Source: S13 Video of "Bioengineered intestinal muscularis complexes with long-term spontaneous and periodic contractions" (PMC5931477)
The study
The authors isolate cells from the intestinal muscle layers of 3 to 7-day-old mice, a mixture that includes smooth muscle cells, interstitial cells of Cajal (gut pacemaker cells), neurons and glia. They grow them in a serum-free "muscularis medium" and test which cell types survive and how the cultures behave.

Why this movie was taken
It is part of the tests of whether pacemaker cells function in the culture. The cells had been in the muscularis medium for 28 days and were loaded with the calcium indicator dye Fluo-4 (green, brighter when intracellular calcium rises). No drug or outside stimulus is described. Single wide-field fluorescence view, room temperature (22 to 25°C), 100x magnification, played in real time; no clock or scale bar is visible in the two frames seen. The numbers 1, 2 and 3 in the first frame appear to mark spots to compare; they are absent from the last frame. Individual cell types are not labelled.

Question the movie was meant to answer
Does intracellular calcium change over time in this culture, and if so, where and with what timing at different places?

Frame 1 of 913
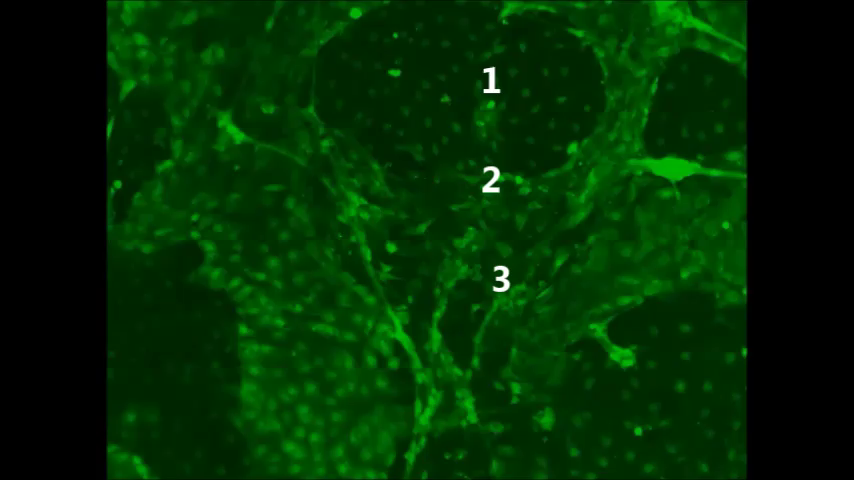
After 28 days in serum-free medium, the gut muscle-layer cells have organised into a connected but uneven tissue. Elongated cells gather into cords that converge and branch, framing patches of thinly spread, weakly fluorescent cells beside a denser cell sheet. A few bright bodies send thick processes toward neighbouring strands; they could be small ganglia or clumped muscle, but shape alone cannot identify them.

In the intact gut, interstitial cells of Cajal release calcium rhythmically from the endoplasmic reticulum. This opens the chloride channel Ano1 and depolarises the cell; the slow wave passes through the pacemaker network and, via gap junctions, into smooth muscle, where L-type channels admit calcium and drive contraction. Enteric neurons and glia modulate this rhythm. The test is whether calcium rises spontaneously here and whether sites 1 to 3 fire together, in sequence or independently. These sites run from within a sparse patch, across its border, to the cords, so a consistent delay between them would suggest a spreading signal.

At this moment Fluo-4 is dim over the sparse patches and brighter in the cords and bright bodies, and a small hazy cell group stands out just below digit 1. Because cell thickness and dye loading also set brightness, this one frame cannot show which cells are active or whether any of them is at rest.

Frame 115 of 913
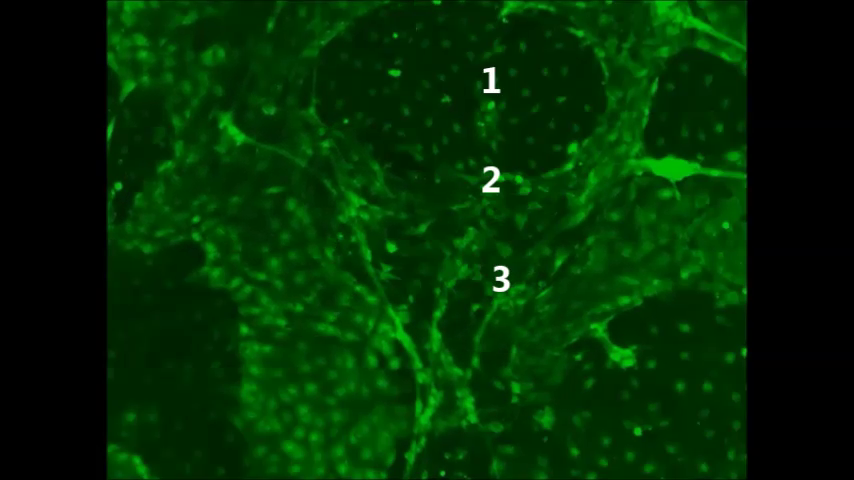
Calcium rises spontaneously across the marked sites twice, and contraction follows each time. The group below digit 1 is already brightening as the movie opens; cells below digit 2 reach half their Fluo-4 rise near frame 6, the thin patch beside the curved strand below digit 3 near 8, and the upper edge of the dense sheet near 14. The next round runs in order at about 71, 72, 74 and 82. Sites 1 and 2 brighten without moving, so these are calcium rises, not tissue sliding into view.

About 3 frames after calcium rises at site 3, the tissue beside it is drawn toward the strand. The dense sheet shortens as its own signal rises, with peaks near 25 and 93. This order fits excitation passing through coupled cells into smooth muscle, where calcium-calmodulin activates myosin. The group at site 1 may be a pacemaker, but its cell type is not labelled.

A larger pull strikes the region left of the large sparse patch. The bright body there is dragged toward the patch from about frame 27, peaks near 36 and is back by about 55, with its process passively stretched. It follows the first round only, so this muscle may have its own trigger.

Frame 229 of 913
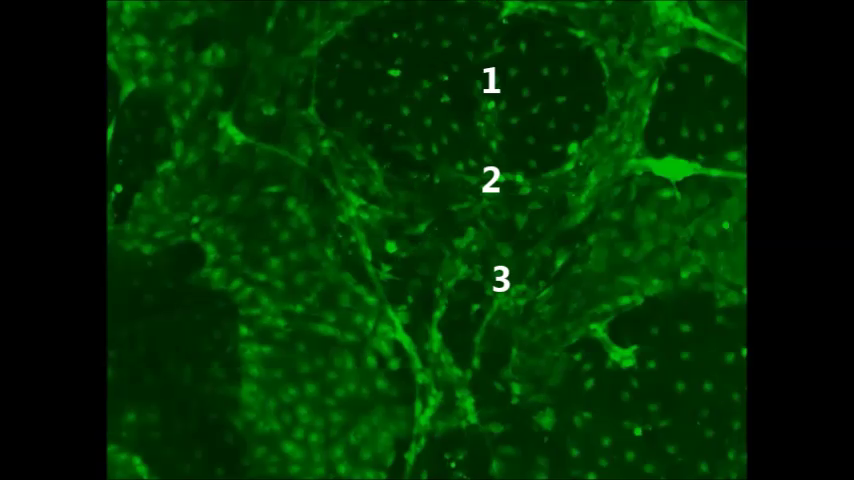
The tissue produces a third round of calcium and contraction, after a separate pull at the far left. From about frame 119 to 150 the small bright cell in the far-left gap and the adjoining tissue are drawn toward the gap's lower end, peaking near 135, while Fluo-4 at sites 1 to 3 is at rest. This muscle therefore contracts outside the calcium rhythm, probably from its own excitability or a nerve input.

Sites 1, 2 and 3 then brighten almost together, near frames 148 to 149, and the upper edge of the dense sheet follows near 157. The tissue beside site 3 shortens with a peak near 159 and the sheet near 167. The site 3 interval, about 75 frames after 66, suggests a loose rhythm. Calcium at site 3 falls within about 20 frames, while the group at site 1 stays raised longer, so clearance differs between cells.

A blurred bright haze sweeps diagonally from the cell-poor area at the lower left, over the dense sheet near 191, and on past site 2 near 205. It brightens whatever lies beneath it for a few frames, so it is an out-of-focus body floating by and not a calcium transient.

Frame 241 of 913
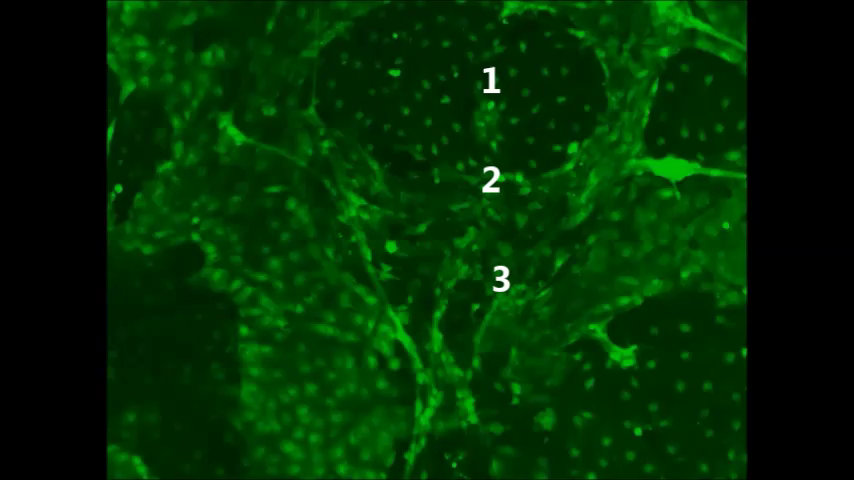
A fourth calcium round begins, and it runs in order down the marked sites. The small group below digit 1 starts to brighten from about frame 232 and reaches half its rise near 236. The cells below digit 2 follow near 237 and the patch below digit 3 near 239, about 90 frames after its previous rise. The cells at sites 1 and 2 hold still, so Fluo-4 is reporting calcium, probably from endoplasmic reticulum release and entry through membrane channels.

The muscle is still almost motionless while this happens; only the tissue beside site 3 begins to shift at the end. The dense sheet has neither brightened nor moved. Calcium therefore rises before force appears, as expected if calcium drives the contraction.

The delays are only a few frames. They fit a signal conducted from the site 1 group through gap junctions, but cells with separate clocks that happen to fire close together could look similar in a single round.

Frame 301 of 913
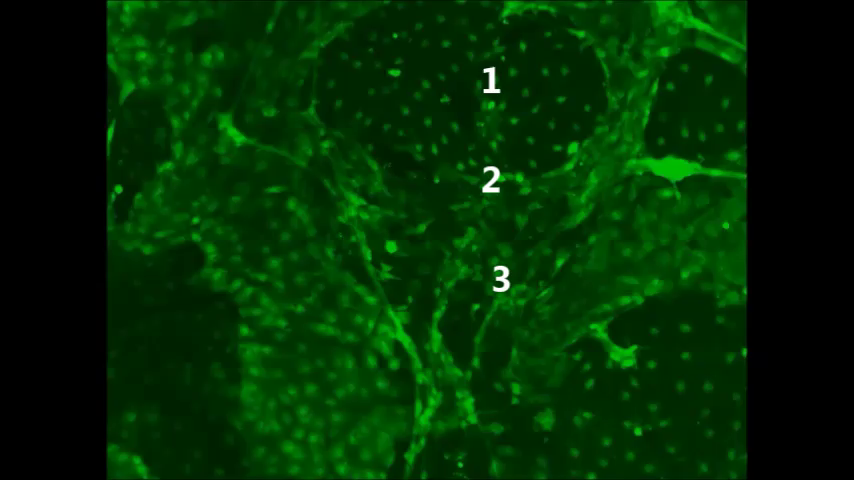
The fourth calcium round reaches the dense sheet, and the muscle contracts and relaxes. Fluo-4 at the sheet's upper edge rises near frame 246, about 7 frames after site 3. The tissue beside site 3 is drawn toward the strand with a peak near 248, and the sheet's elongated cell and its neighbours are pulled furthest near 256. The left bright body shifts a little with them, probably passively. Most of the recoil is over by about 280, as myosin light-chain phosphatase probably switches myosin off and stretched matrix and junctions pull the tissue back.

Calcium then falls at different speeds. Site 3 drops to near its resting level by about 265, whereas the group at site 1 declines slowly until 301. Cells generally lower calcium with SERCA pumps and plasma-membrane extrusion, so the slower group may clear less quickly or release for longer. The last small step down at 301 is a video refresh, but the long decline before it is real.

The order site, sheet, then force matches the earlier rounds, which makes a conducted signal more likely than chance coincidence.

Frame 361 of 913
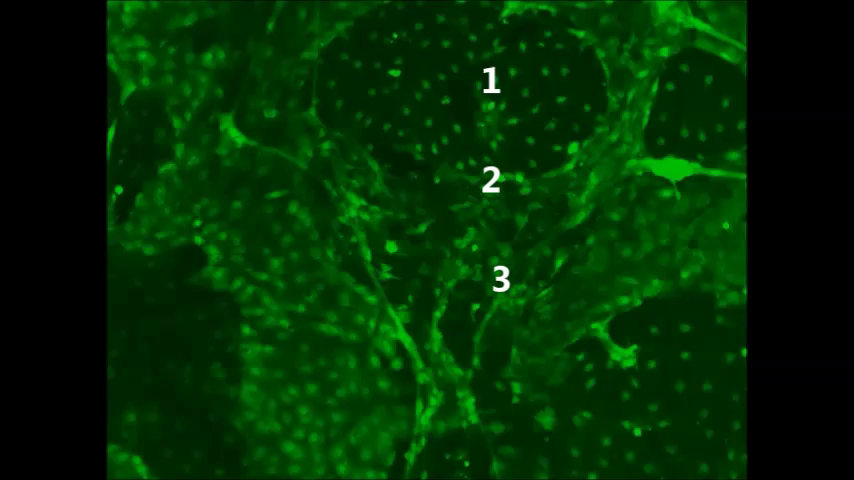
A fifth calcium round passes through the culture. The group below digit 1 begins to brighten near frame 317 and reaches half its rise near 328. The cells below digit 2 follow near 334, the patch below digit 3 near 337, and the upper edge of the dense sheet near 345. Site 1 now leads site 3 by about 9 frames, compared with about 3 or fewer in the earlier rounds, so the excitation takes longer to recruit the next cells, or the leading group fires early.

Contraction follows calcium again: the tissue beside site 3 shortens with a peak near 347 and the dense sheet near 353. Both are largely recoiling by 361. The site 3 interval is about 98 frames, so the rhythm recurs without being strict.

Repeated release, clearance and refilling in the same cells is what pacemaker cells do, but smooth muscle and glia can also oscillate, and no marker identifies the site 1 group. The refresh at frame 361 sharpens the image, yet the rise and fall of these signals occur between refreshes and cannot come from it.

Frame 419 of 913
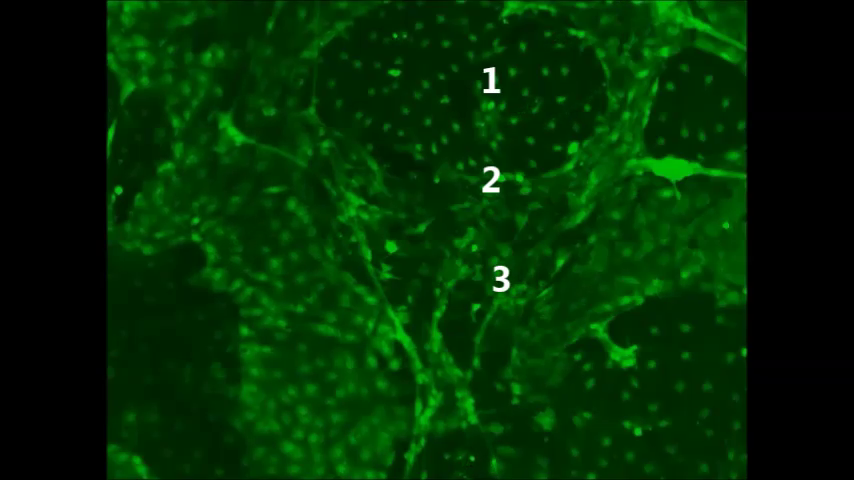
The muscle relaxes from the fifth contraction, and the leading group then starts to load calcium again. The elongated cell of the dense sheet and its neighbours spring back together by about frame 371 and hardly move afterwards. Probably smooth muscle calcium has fallen, myosin light-chain phosphatase has switched off myosin, and the strained tissue has pulled the sheet back.

Fluo-4 at sites 2 and 3 falls to its resting level and stays there through 419. In the group below digit 1 it declines slowly at first, then climbs again from about frame 405, passing half its rise near 415, while nothing around it moves. The rise is confined to that group so far, with the sheet and cords at rest.

An isolated rise in the cells that led earlier rounds is what a pacemaker site would show before its neighbours are recruited. It also shows that this group can raise calcium without an incoming signal from sites 2 or 3, although an unseen input from out-of-focus cells is possible.

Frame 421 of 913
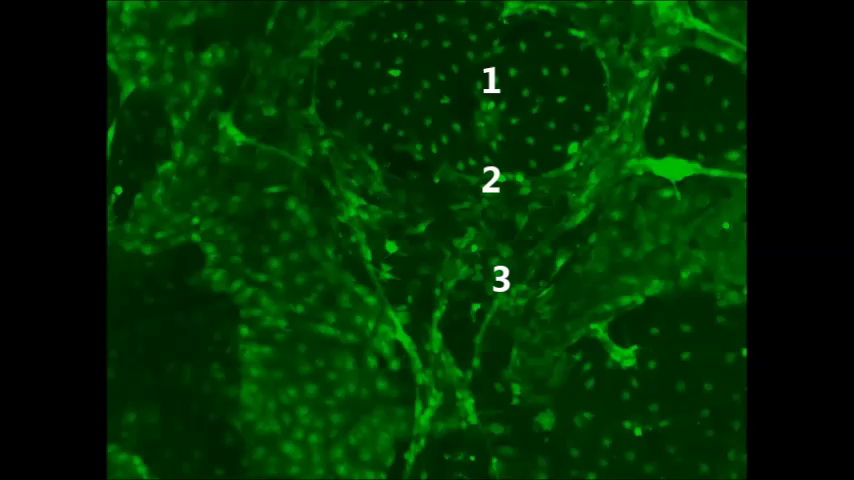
The leading group is active while the rest of the tissue waits. Fluo-4 in the cells below digit 1 remains raised, but sites 2 and 3 are still at rest and the dense sheet is dim. No muscle moves: the left bright body, its process, the elongated cell in the dense sheet and the cells along the cord hold their positions, so myosin-driven tension is probably at its resting level.

Site 1 has now been raised for several frames without a visible response at site 2. If the signal is conducted, the neighbours are being brought to threshold slowly, perhaps because gap-junction coupling is weak or their calcium stores are not yet refilled.

The fine change in texture across many unrelated cells is a video refresh, not a shared calcium change.

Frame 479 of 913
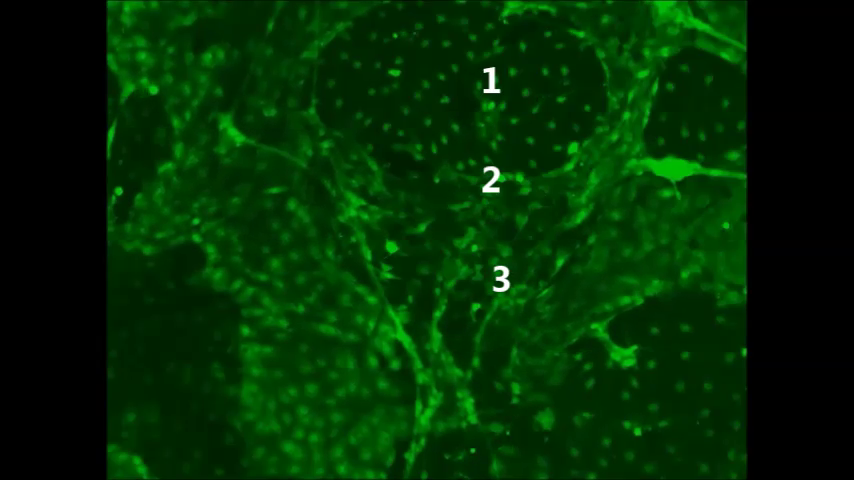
The sixth calcium round spreads from site 1, and the muscle contracts. Cells below digit 2 brighten near frame 428, about 13 frames after the site 1 group, then the patch below digit 3 near 431 and the upper edge of the dense sheet near 441. The patch at site 3 brightens before anything there moves. The tissue beside it then shortens with a peak near 443, and the sheet's elongated cell and the neighbours bordering the dark gap are pulled furthest near 449 and are mostly back by 460.

The delay from site 1 to site 2 has lengthened, while that from site 3 to the sheet stays short. The weak link is therefore probably the one between the leading group and its first neighbours. Smooth muscle then follows calcium closely, as L-type entry and myosin activation would predict.

A round, Fluo-4-bright body also enters beside the far-left gap and glides steadily over the tissue through frame 479. Its speed far exceeds cell crawling, and it continues through the relaxation, so it is probably a detached cell carried by the medium, not a calcium signal.

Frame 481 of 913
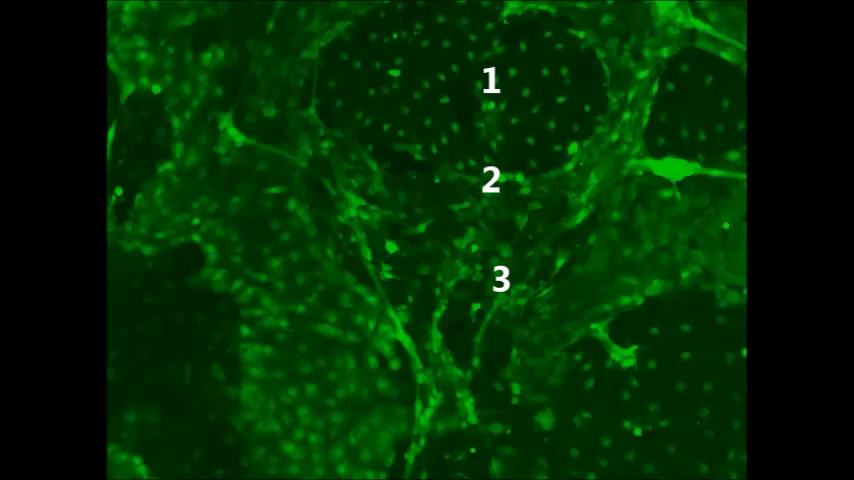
The muscle-layer tissue rests after the sixth contraction, with no new calcium rise. The dense sheet, the left bright body with its process, and the cords around site 3 hold their positions, so the contractile cells have probably returned to resting tension. Fluo-4 is back near its resting level in the group below digit 1, in the cells below digit 2 and in the patch below digit 3. The slight sharpening of many cells at once is the video refresh expected 60 frames after frame 421, not a shared calcium change.

The round body beside the far-left gap still advances while its neighbours stay put, which supports a detached cell carried by the medium. With calcium and tension low together, this looks like the refilling phase between rounds; two frames are too short to show the next one begin.

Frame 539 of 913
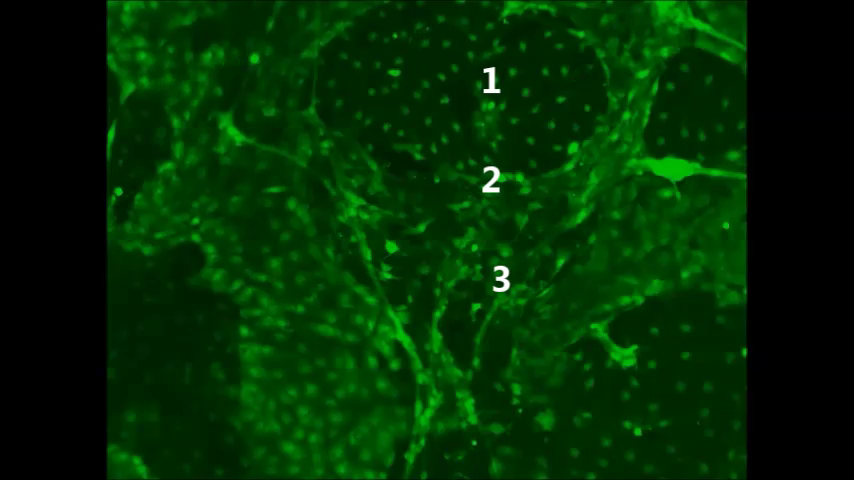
The tissue rests for most of this interval, and then the leading group starts the seventh calcium round. The left bright body, its process, the elongated cell in the dense sheet and the gap-edge cells hold their places through frame 539, so smooth muscle tension is probably at resting level. In the cells below digit 1, Fluo-4 climbs from about frame 523 and passes half its rise near 529. The cells below digit 2 are part-way up by 538, while the patch below digit 3 is still at rest.

Site 1 again leads, and its rise begins well before the next video refresh, so compression cannot produce it. The cells do not move as they brighten. The order so far, site 1 then site 2 with no contraction yet, matches earlier rounds and supports a signal travelling toward the muscle.

The loose round body glides at nearly constant speed from the far-left gap over the tissue above the left bright body. It does not pull on or brighten the cells it passes, which fits a detached cell drifting in the medium, while a similar round cell in the gap stays put and is probably attached.

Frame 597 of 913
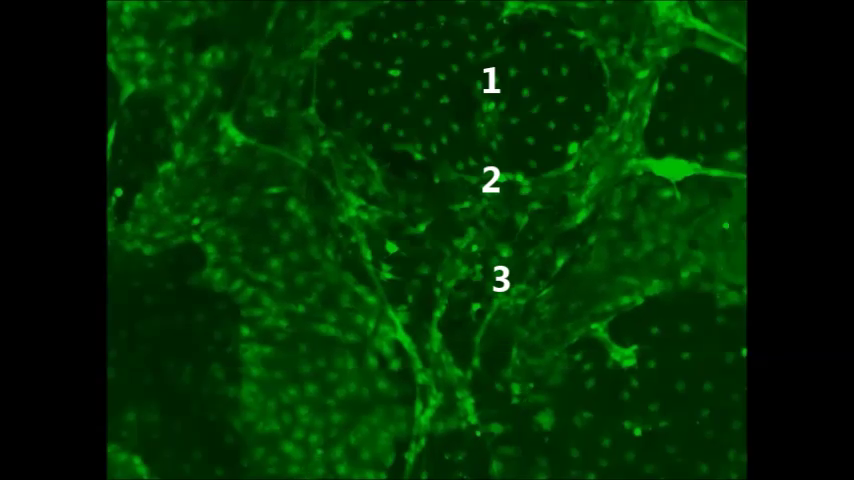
The seventh calcium round reaches the muscle, which contracts. The patch below digit 3 brightens near frame 545, about 16 frames after site 1, and the upper edge of the dense sheet near 551. The tissue beside site 3 shortens with a peak near 553. The sheet's elongated cell and the gap-edge cells are pulled furthest near 560 and have largely recoiled by about 580. The left bright body moves less, so it is probably pulled along.

Sites 2 and 3 are now about 7 frames apart, compared with 1 to 3 before, so conduction along the sites is slower in this round. The sheet still follows site 3 within about 6 frames. The site 3 interval, about 114 frames, is the longest so far. A pacemaker group with slowly refilling stores, or falling coupling between cells, could explain both changes.

Calcium at site 3 falls within about 20 frames, and at site 1 it declines until the end of the interval. The loose round cell drifts on to the edge of the sparse patch, unaffected by the twitch.

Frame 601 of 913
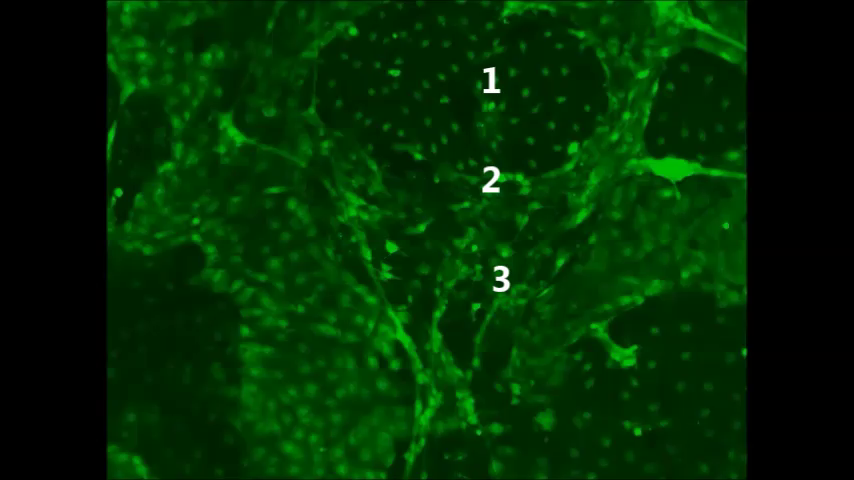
The muscle-layer tissue is at rest after the seventh contraction. The left bright body, its process, the gap-edge cells and the dense sheet hold their positions, so the recoil appears complete and smooth muscle tension is probably back at its resting level.

Fluo-4 is at its resting level in the group below digit 1, in the cells below digit 2 and in the patch below digit 3. Many unrelated cells and cords change slightly in texture together at frames 600 to 601. This is the video refresh due 60 frames after the one at 541, so it is not evidence of a calcium wave shared across the network.

The loose round cell keeps drifting along the edge of the sparse patch while the attached cells beneath it stay still, so flow in the medium remains the best explanation. Four frames are too few to show the next calcium round begin.

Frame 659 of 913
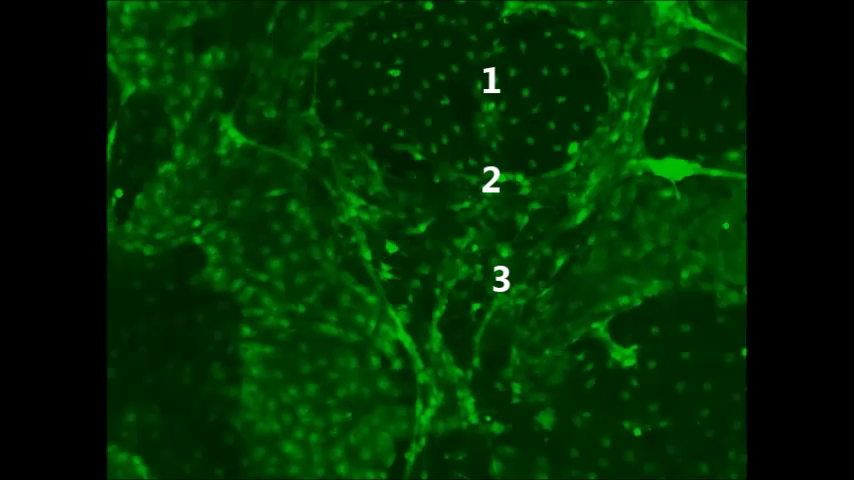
An eighth calcium round runs in order and the muscle contracts. The group below digit 1 passes half its rise near frame 616, the cells below digit 2 near 623, the patch below digit 3 near 633 and the upper edge of the dense sheet near 640. The tissue beside site 3 shortens with a peak near 642, and the sheet's elongated cell and gap-edge cells near 648. The sheet has not fully recoiled by 659.

The step from site 2 to site 3 takes about 10 frames, the longest yet, while site 3 to the sheet still takes about 7. The leading group's own rise is now a little over half of what it was in the second round, although its resting signal has not fallen. Dye loss alone therefore explains this poorly; weaker release or fewer active cells is more likely.

The loose round cell passes over the upper part of the sparse patch and is almost out of view, without disturbing the attached cells. A smaller bright body creeps away from the end of the strand below site 3, much more slowly. It is probably a loose cell or fragment, so its movement is not a travelling calcium signal.

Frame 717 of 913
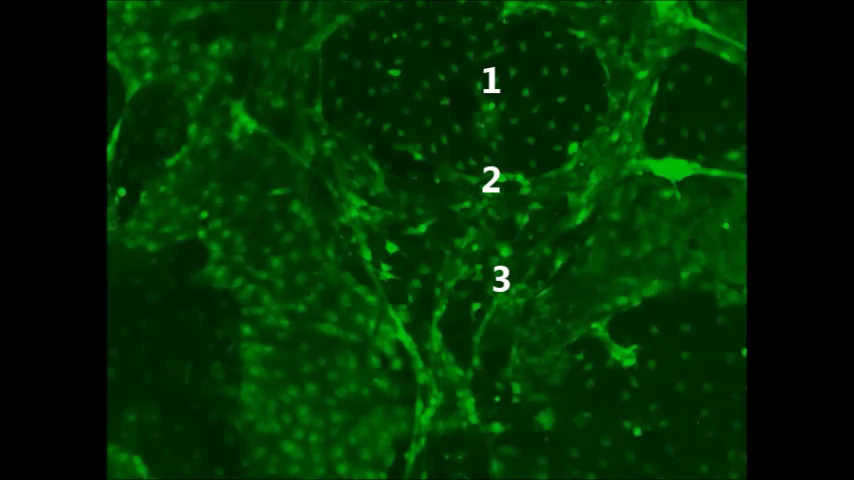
A ninth, weaker calcium round crosses the sites, and a strong separate contraction then seizes the region of the left bright body. Fluo-4 passes half its rise near frame 694 below digit 1, 701 below digit 2, 704 below digit 3 and 710 at the upper edge of the dense sheet. The rises at sites 1 and 3 are well under half their early size, and the tissue beside site 3 barely moves, with a small peak near 711. Force there scales with calcium, as expected if calcium drives myosin.

From about 709 the left body is pulled toward the large sparse patch. Its curved process straightens, the far-left gap widens and the patch's near border is drawn inward, close to the geometry of the pull near frame 36. Sites 1 to 3 hold still. Smooth muscle above the body probably shortens, with body and process passively strained.

Both strong pulls began within about 20 frames of a round at site 3, but most rounds had none. The round may sometimes recruit this muscle, or the muscle may have its own trigger. Tissue motion would hide its calcium signal. Recoil is not yet visible.

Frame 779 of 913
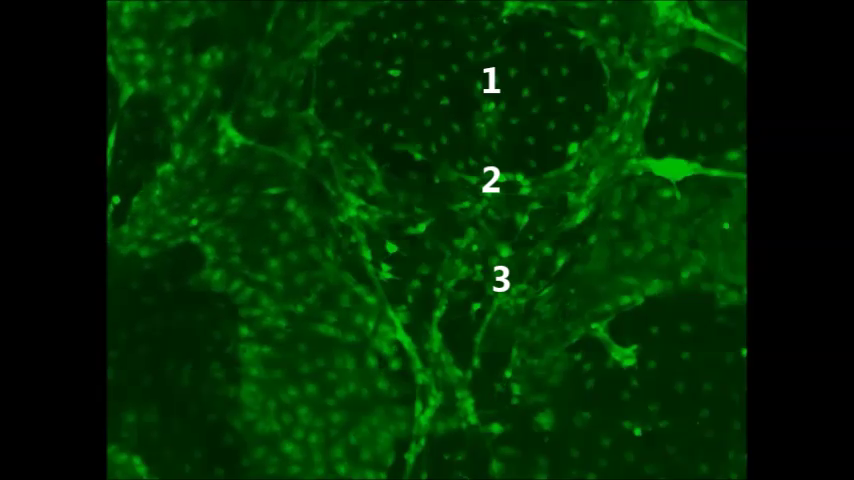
The contractile group above the left bright body relaxes, and the strained tissue returns: a fast recoil by frame 738, then almost no movement to 769. The body drops back, its process slackens, the far-left gap narrows and the small bright cells of the dense sheet follow. As calcium falls, myosin light-chain phosphatase probably switches smooth muscle myosin off, and elastic matrix and cell junctions pull the tissue back.

A tenth calcium round then begins. The rise below digit 1 is faint, passing its half-point near 771; the cells below digit 2 follow near 777 and the patch below digit 3 near 778. Sites 2 and 3 still respond although the leading group has nearly faded, so its visible signal may under-report the trigger or another cell may now help to lead.

By 779 a second movement also appears: the attached round cell in the gap shifts toward the gap's lower end, as it did near frame 135. It starts before the dense sheet brightens, so the calcium round does not obviously cause it.

Several single cells around site 3 have brightened gradually over the last few hundred frames and stay bright, unlike these brief rises.

